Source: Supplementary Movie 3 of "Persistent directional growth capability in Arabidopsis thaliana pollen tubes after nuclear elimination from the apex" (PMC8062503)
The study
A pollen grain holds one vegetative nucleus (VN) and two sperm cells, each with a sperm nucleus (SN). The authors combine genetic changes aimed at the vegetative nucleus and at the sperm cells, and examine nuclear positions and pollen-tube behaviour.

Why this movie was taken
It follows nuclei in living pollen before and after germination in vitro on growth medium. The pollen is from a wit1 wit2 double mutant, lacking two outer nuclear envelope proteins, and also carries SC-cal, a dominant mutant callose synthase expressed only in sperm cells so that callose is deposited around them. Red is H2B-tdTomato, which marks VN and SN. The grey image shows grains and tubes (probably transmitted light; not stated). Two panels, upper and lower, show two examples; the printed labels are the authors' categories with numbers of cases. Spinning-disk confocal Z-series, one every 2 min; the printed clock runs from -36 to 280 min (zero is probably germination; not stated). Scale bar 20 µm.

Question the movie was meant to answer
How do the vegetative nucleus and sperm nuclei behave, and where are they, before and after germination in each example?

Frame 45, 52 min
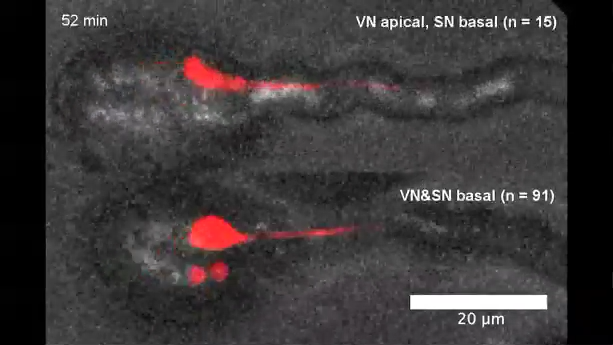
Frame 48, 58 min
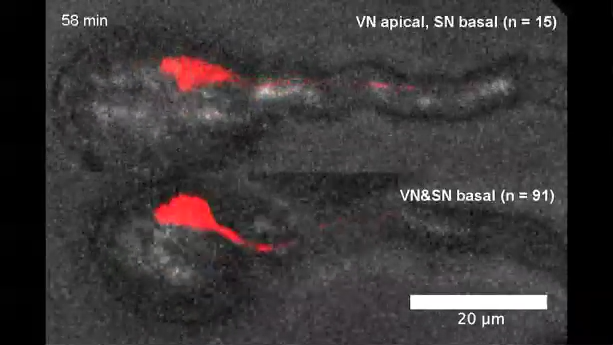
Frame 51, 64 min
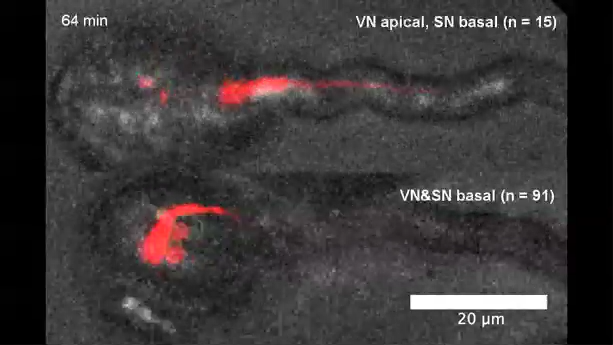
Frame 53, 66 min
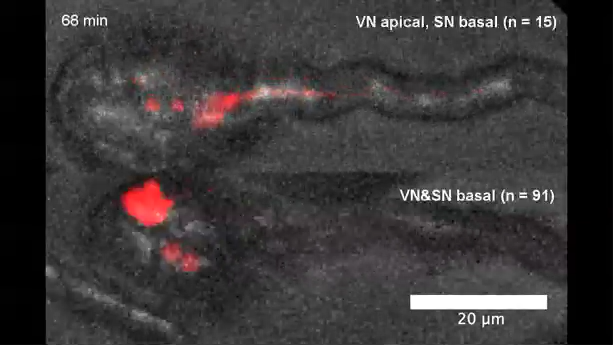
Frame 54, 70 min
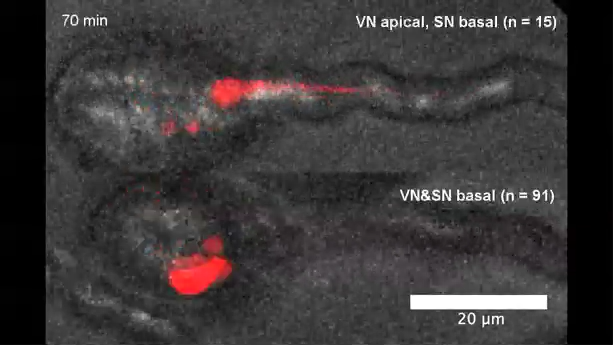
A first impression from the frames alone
One failed entry attempt, then a lasting change to a compact nucleus that never tries again. Seen: the lower vegetative nucleus sends a thread of about 20 µm at 50-52 min, withdraws it by 60 min and reabsorbs it by about 66 min. It stays angular and fast-moving to about 80 min, is a compact oval or round body from 90 min, and sends no further thread to 280 min, although the nuclei keep moving. Inference: entry may have a limited window, set by falling streaming force, a longer and more vacuolated tube, loss of cytoskeletal continuity through the neck, or nuclear stiffening. A missed window could help explain why the all-basal class is commoner (91 versus 15), which chance retention alone would not predict in time.

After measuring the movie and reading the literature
A pollen nucleus tries once, then settles
In one mutant pollen grain the main nucleus pushed a thin thread into the growing tube for a few minutes, pulled it back, later slowed and looked as round as before germination, and was not seen to try again; why is unknown.

This concerns one failing grain (1 of 1 shown; 91 recorded) and one entering grain. The tests that would decide the cause, imaging of streaming, actin and the callose plug, or attempt rates in the other grains, cannot be run on this movie.

What is seen: the lower vegetative nucleus becomes pointed at 48-50 min, holds a thread of at least 10-17 um through the neck at 52-58 min, and has reabsorbed it by 66 min. No later thread appears in 108 of 108 frames; even dimmed to the worst late focus, the thread would stand far above background. The tail measure finds the upper grain's thread from 44 to 80 min, so it works on a known case.

Two parts of the original claim do not hold as written. The compact nucleus is not a new state: shape, size and speed late in the movie match those before germination. And a switch at 80-90 min is not established: the fall in speed appears when dim frames are dropped and disappears when frames cut by the panel border are dropped (n=3). Slower movement from about 112 min survives both.

Nor does a failed attempt close the door. The upper nucleus reached the neck, fell back at 68 min, and entered at 76 min.

The cause is open. The leading idea is that movement inside the grain draws the nucleus into the neck, and that this weakens with time. Sperm and vegetative nuclei in the lower grain slow together under loose tracking (rho 0.46, 68 steps) but not under strict tracking (rho 0.25, 23 steps). Motion in the grey image does not fall at 82 min, and the upper sperm nuclei stay mobile. Chance in one grain remains nearly as likely.

The source paper uses this movie only to argue against tethering, and counts end points. Its plug timing and plug-isolation assay give an ordinary reason why delivery to the tip eventually ends. Its basal-class nuclei can lie past the neck, so 91 versus 15 says nothing about timing.

The nearest opened paper, PMC11211427, shows normal entry at about 56 um tube length, oscillation with streaming, and repeated failed trials at a tube branch. What remains new is one failed thread at the grain neck in this mutant. Six literature searches returned no report of a time-limited entry window, but one grain cannot demonstrate one.

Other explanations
(1) Chance within one grain, about 0.35: one attempt cannot separate a closed window from a low constant rate. FOR: n=1. AGAINST: slower movement after 112 min.
(2) Loss of continuity at the neck or plugging specifically, about 0.13. FOR: lower VN stays near the neck (median 8.7-13.3 um, minimum 4.8, after 112 min) without a thread. AGAINST: nothing imaged; the Fig. 6/Movie 4 pre- and post-plug tubes both have nuclei already past the neck.
(3) Nuclear stiffening, about 0.04. FOR: round late. AGAINST: same shape before germination. The SN data are too thin to exclude it.
(4) Missed later threads, about 0.03: dim frames, 2-min sampling. AGAINST: detection margin in a check.
'A failed attempt prevents entry' is contradicted by 1 of 1 entering grain: upper VN reached the neck at 64-66 min (x=250-258 px), fell back to 218 at 68 min, entered at 76 min (x=329).

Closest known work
Nearest, opened: PMC11211427. Same: VN oscillates with streaming, and in drug-washout branched tubes makes 'several trials' and fails to enter in 50% (n=20). Differs: branch site in drug-treated tubes, not the grain neck of wit1/2 SC-cal. Left as new: one failed thread at the grain neck in this genotype, with no later attempt.
PMC9729840 (opened): VN basal in 97% of sperm-less wit1 wit2 tubes (n=65); explains the common all-basal class without timing.
PMC7529407 (opened): wit12 VN in tubes shorter and rounder, attributed to lower force.
PMC3502330 (opened): plug timing; sperm can pass an incomplete plug.
PMC4765795 (opened): SUN-WIP-WIT in VN migration, end-point order.
PMC8062503: source. Not opened: Zhou and Meier 2014; PMC7921805 (abstract opening only).

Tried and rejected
Eccentricity of the VN core did not separate periods. Grey-image motion as a streaming proxy: inconclusive and partly against. Shared VN-SN slowing: supported by the looser tracking, not by the strict one, so downgraded. Fall in speed at 80-82 min: depends on the frame filter, so moved to 'by about 112 min'. The apparent shrinkage at 152-240 min rejected: dim frames, area recovers. The 91:15 argument rejected: end-point counts have no timing, and 'basal' includes nuclei past the neck.

